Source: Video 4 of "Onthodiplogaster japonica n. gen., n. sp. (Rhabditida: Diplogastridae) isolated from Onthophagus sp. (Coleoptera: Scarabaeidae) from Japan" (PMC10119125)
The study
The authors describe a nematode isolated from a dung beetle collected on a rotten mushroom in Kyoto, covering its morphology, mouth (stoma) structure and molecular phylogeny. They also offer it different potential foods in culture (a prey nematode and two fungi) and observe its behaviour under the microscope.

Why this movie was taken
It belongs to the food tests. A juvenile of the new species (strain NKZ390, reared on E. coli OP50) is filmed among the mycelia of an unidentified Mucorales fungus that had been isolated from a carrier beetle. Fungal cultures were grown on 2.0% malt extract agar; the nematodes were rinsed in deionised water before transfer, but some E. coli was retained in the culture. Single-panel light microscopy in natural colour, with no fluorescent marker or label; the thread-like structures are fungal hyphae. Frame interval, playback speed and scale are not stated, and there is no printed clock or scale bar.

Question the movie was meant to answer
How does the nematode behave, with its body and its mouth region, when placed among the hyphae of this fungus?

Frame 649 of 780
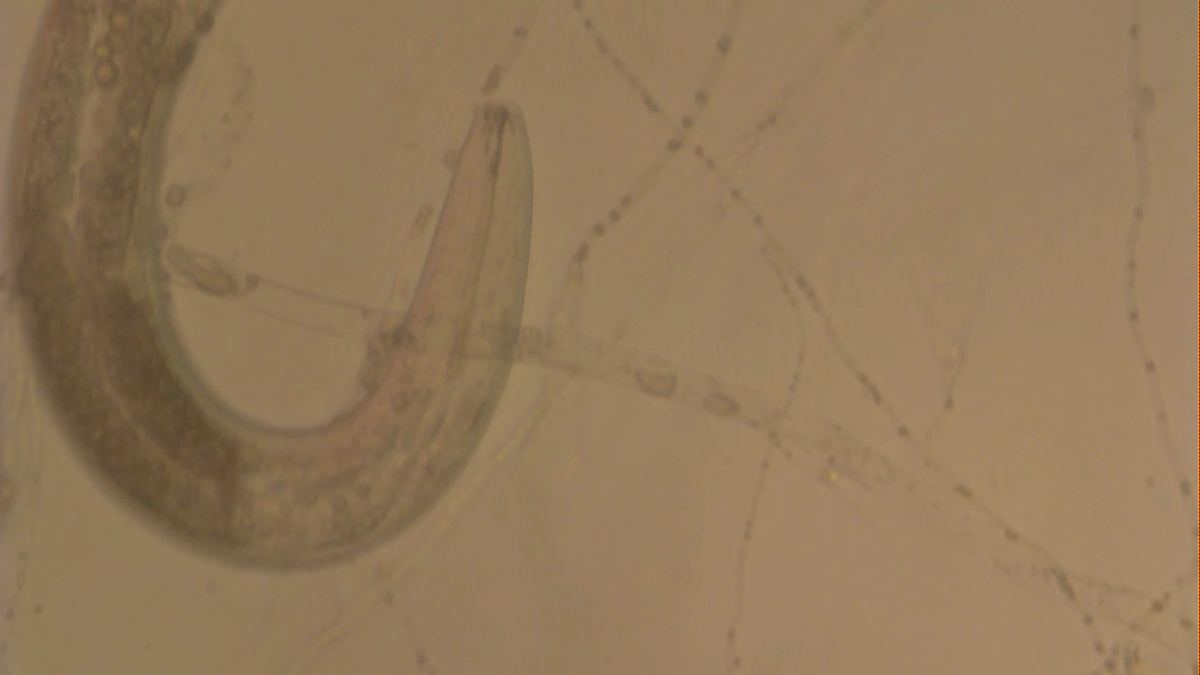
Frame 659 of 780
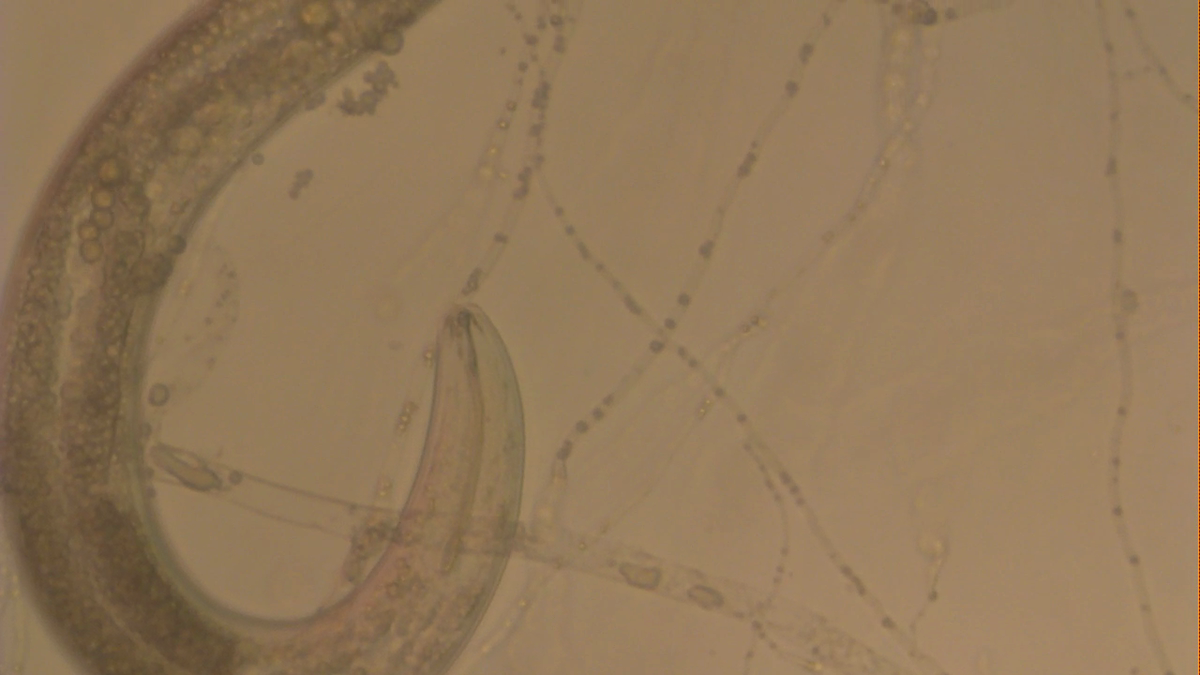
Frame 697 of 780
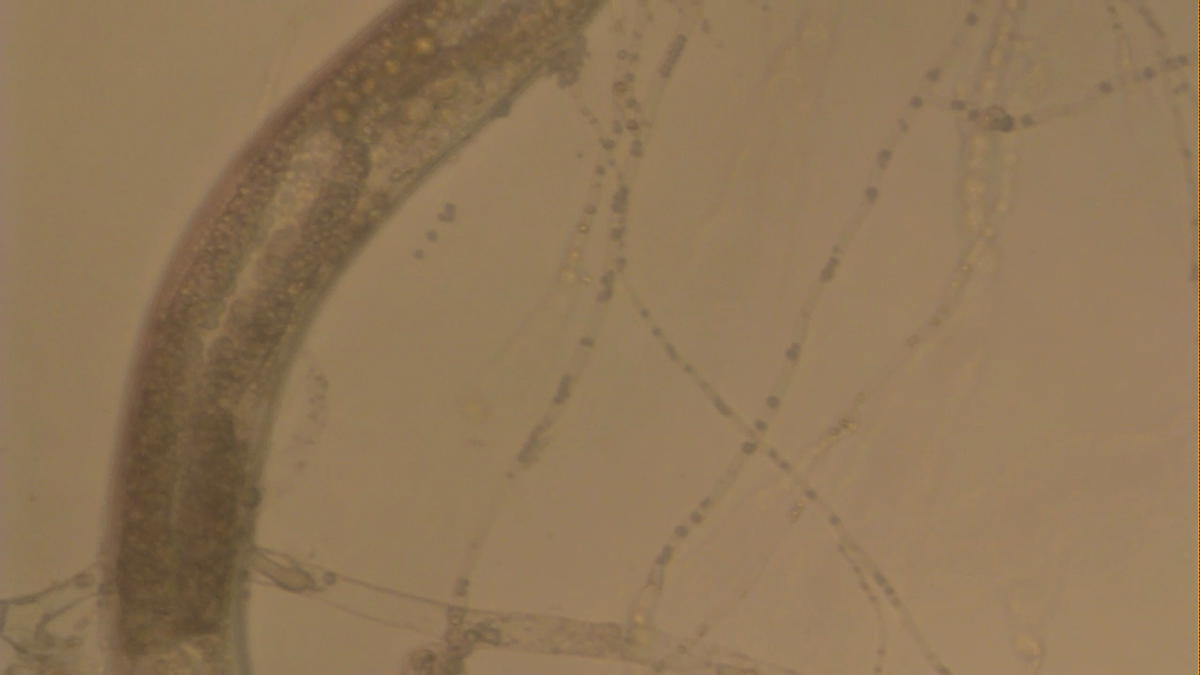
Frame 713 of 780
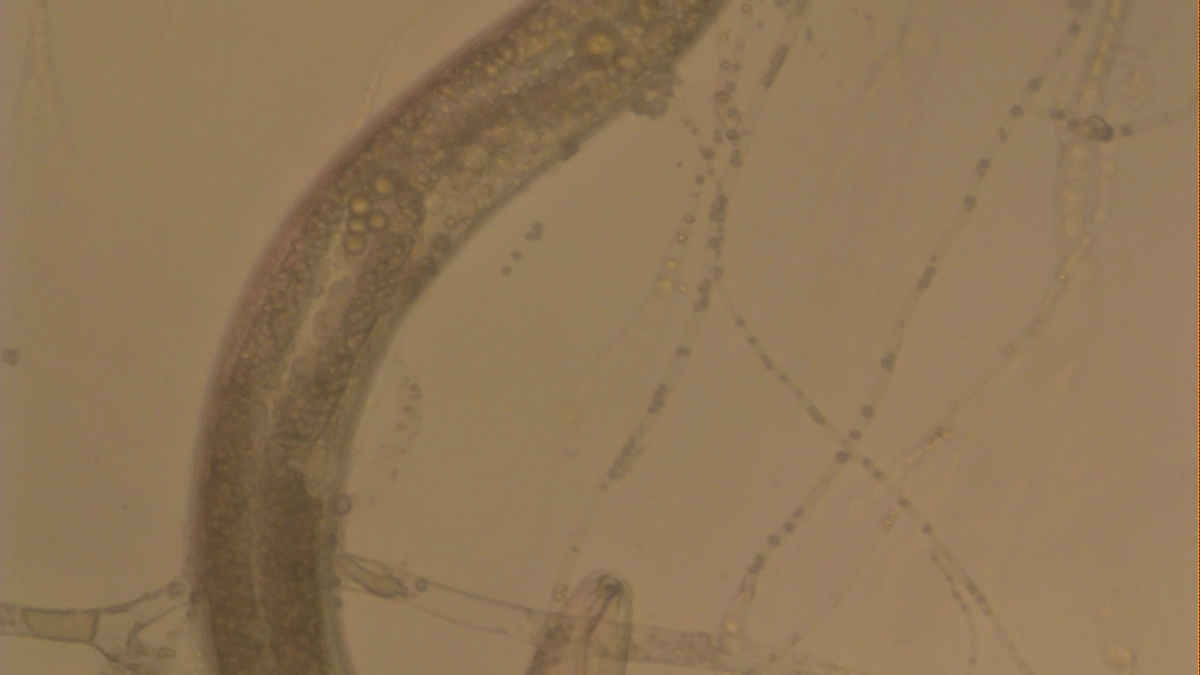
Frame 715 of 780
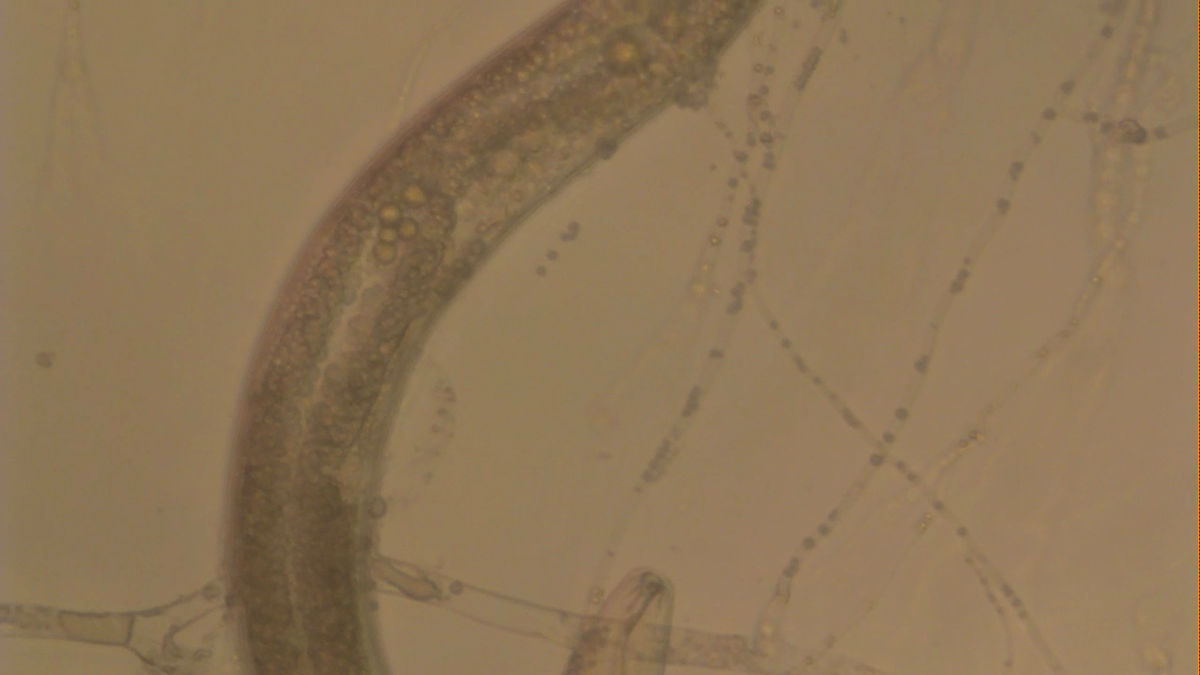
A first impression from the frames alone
Hyphal contents shift and thin only where the worm crossed, with no visible wall break. Earlier frame-by-frame comparison showed the oval body about a fifth of a body width nearer the junction at 685 than at 573, with sparser granules around it. After the second crossing the clump lost its oval form and trailed along the hypha. Side-branch droplets at similar focus did not change, so the effect is local. Suction through a small puncture, tooth damage that lets turgor push contents along, or simple squeezing by the neck would each fit. This is the only change in fungal contents that follows worm contact in the movie, so it is the best place to decide between feeding and mechanical pressure.

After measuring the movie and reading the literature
Worm's head shoves and thins a hypha's contents
In one fungal thread, both times a young nematode slid its head across, the droplets inside the thread's outline were left displaced or deformed, and after the first pass the neighbouring stretch stayed thinner; this resembles pushing, perhaps with a small leak, more than the sucking seen when the same species feeds on another fungus, but the cause is untested.

Whether the worm fed here or only pushed cannot be settled: the tests that would decide it, dyed contents, a wall dye and a blunt probe, cannot be run on a file. What can be tested shows a real, local change at one hypha, after 2 of 2 head passes by one animal.

Before contact, a droplet clump with a distinct oval lay right of a crossing branch and held still over frames 521-573, with dense granules to its right. The lips covered it at 575-581; by 585-589 it had moved left. When the worm withdrew, the oval sat about 25 pixels nearer the crossing, a quarter of the neck width, and the neighbouring stretch was clearer. Landmarks stayed put in clear frames, and granule contrast fell about 30% while neighbouring branches did not lose contrast. A second pass at 703-707 turned the oval into a wedge, without further thinning.

Pushing is the better reading, at about 55%. The clump moved away from the lips. It looked packed against the crossing while the neck pressed and looser when the neck withdrew. My correlations between neck flank and clump are high but not independent, because the flank enters the measurement, so this rests on the images. At a second site in the same movie, a droplet ring moved 4-6 pixels during contact and returned.

Feeding by the same species on Botrytis looks different. In Movie S3 the mouth stays on one hypha, the compartment loses more than half its contrast while neighbours keep theirs, and droplets run toward the mouth.

Three results count against simple pushing. The missing darkness does not pile up nearby. The thinning persists. And at the second site contact left no lasting change, so only 1 of 2 testable sites was altered. A small cut with leakage, at about 28%, would explain these, as would contents leaving the focal plane or entering the side branch. No wall gap or plume is visible, at limited resolution.

The paper reports feeding behaviour on this fungus that was not active, no propagation, and possible hyphal damage; its opened figures and supplement do not show this event. The nearest other paper opened describes a relative cutting hyphae and taking in contents. The first reader's observation stands, with the correction that the crossing cluster also shifted. It is a modest single case and does not demonstrate feeding.

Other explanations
(1) Tooth damage or a small cut, with turgor or suction removing some granules (about 28%). For: open stoma directly over the clump at 575-581 and 703-707; net optical loss about 18% (arithmetic) that persists; the other contacted site did not change lastingly. Against: no plume, no visible gap, no sustained hold, clump moves away from the mouth. Can coexist with pushing.
(2) Surface material (retained E. coli or debris) wiped aside (about 9%). For: E. coli retained. Against: granules bounded by both walls and a sharp cross-line near x=1005.
(3) Contents moved into the crossing branch or out of focus, or compacted so darkness no longer adds (about 7%). Explains non-conservation without loss; not excluded.
(4) Drift, focus or compression artefact (about 1%): rejected by landmarks and contrast controls.

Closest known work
PMC10119125 (passages read): same animal and fungus; reports feeding behaviour on Mucorales and drainage in Botrytis, and suggests hyphal damage; does not report contents displaced in a hypha by a pass of the head. PMC4873264 (passages read): the relative Neodiplogaster acaloleptae cuts hyphae open like scissors and takes in contents; active intake, not displacement away from the mouth. Seen in search only, not opened: PMC5656841 and PMC10023807 (wounding and septal plugging, septate fungi, no nematode). Five searches returned nothing on non-feeding nematode contact shifting hyphal contents. What is left as new: one instance of lasting displacement and thinning after brief passes.

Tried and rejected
Drift and focus: rejected. First neck-edge trace failed, r=-0.34; the repaired one gives high r but is confounded, so it is not used as proof. Oval template after deformation: false match at +33 to +35 px. S3 segment-averaged shift was near zero because the draining compartment was short; kymograph, crops and local contrast show the event. Darkness in fixed S3 bands changed only about 1 percentage point, a weak readout. At the second S4 site, upper group and left row matched poorly before contact (r 0.39-0.71), so only ring and lower dots count. A third site, probed at 61-245: dots outside contact were stable, but the contacted node was lost to matching (r 0.27-0.6), so untestable. Pharyngeal pumping and real-time speeds not measured.

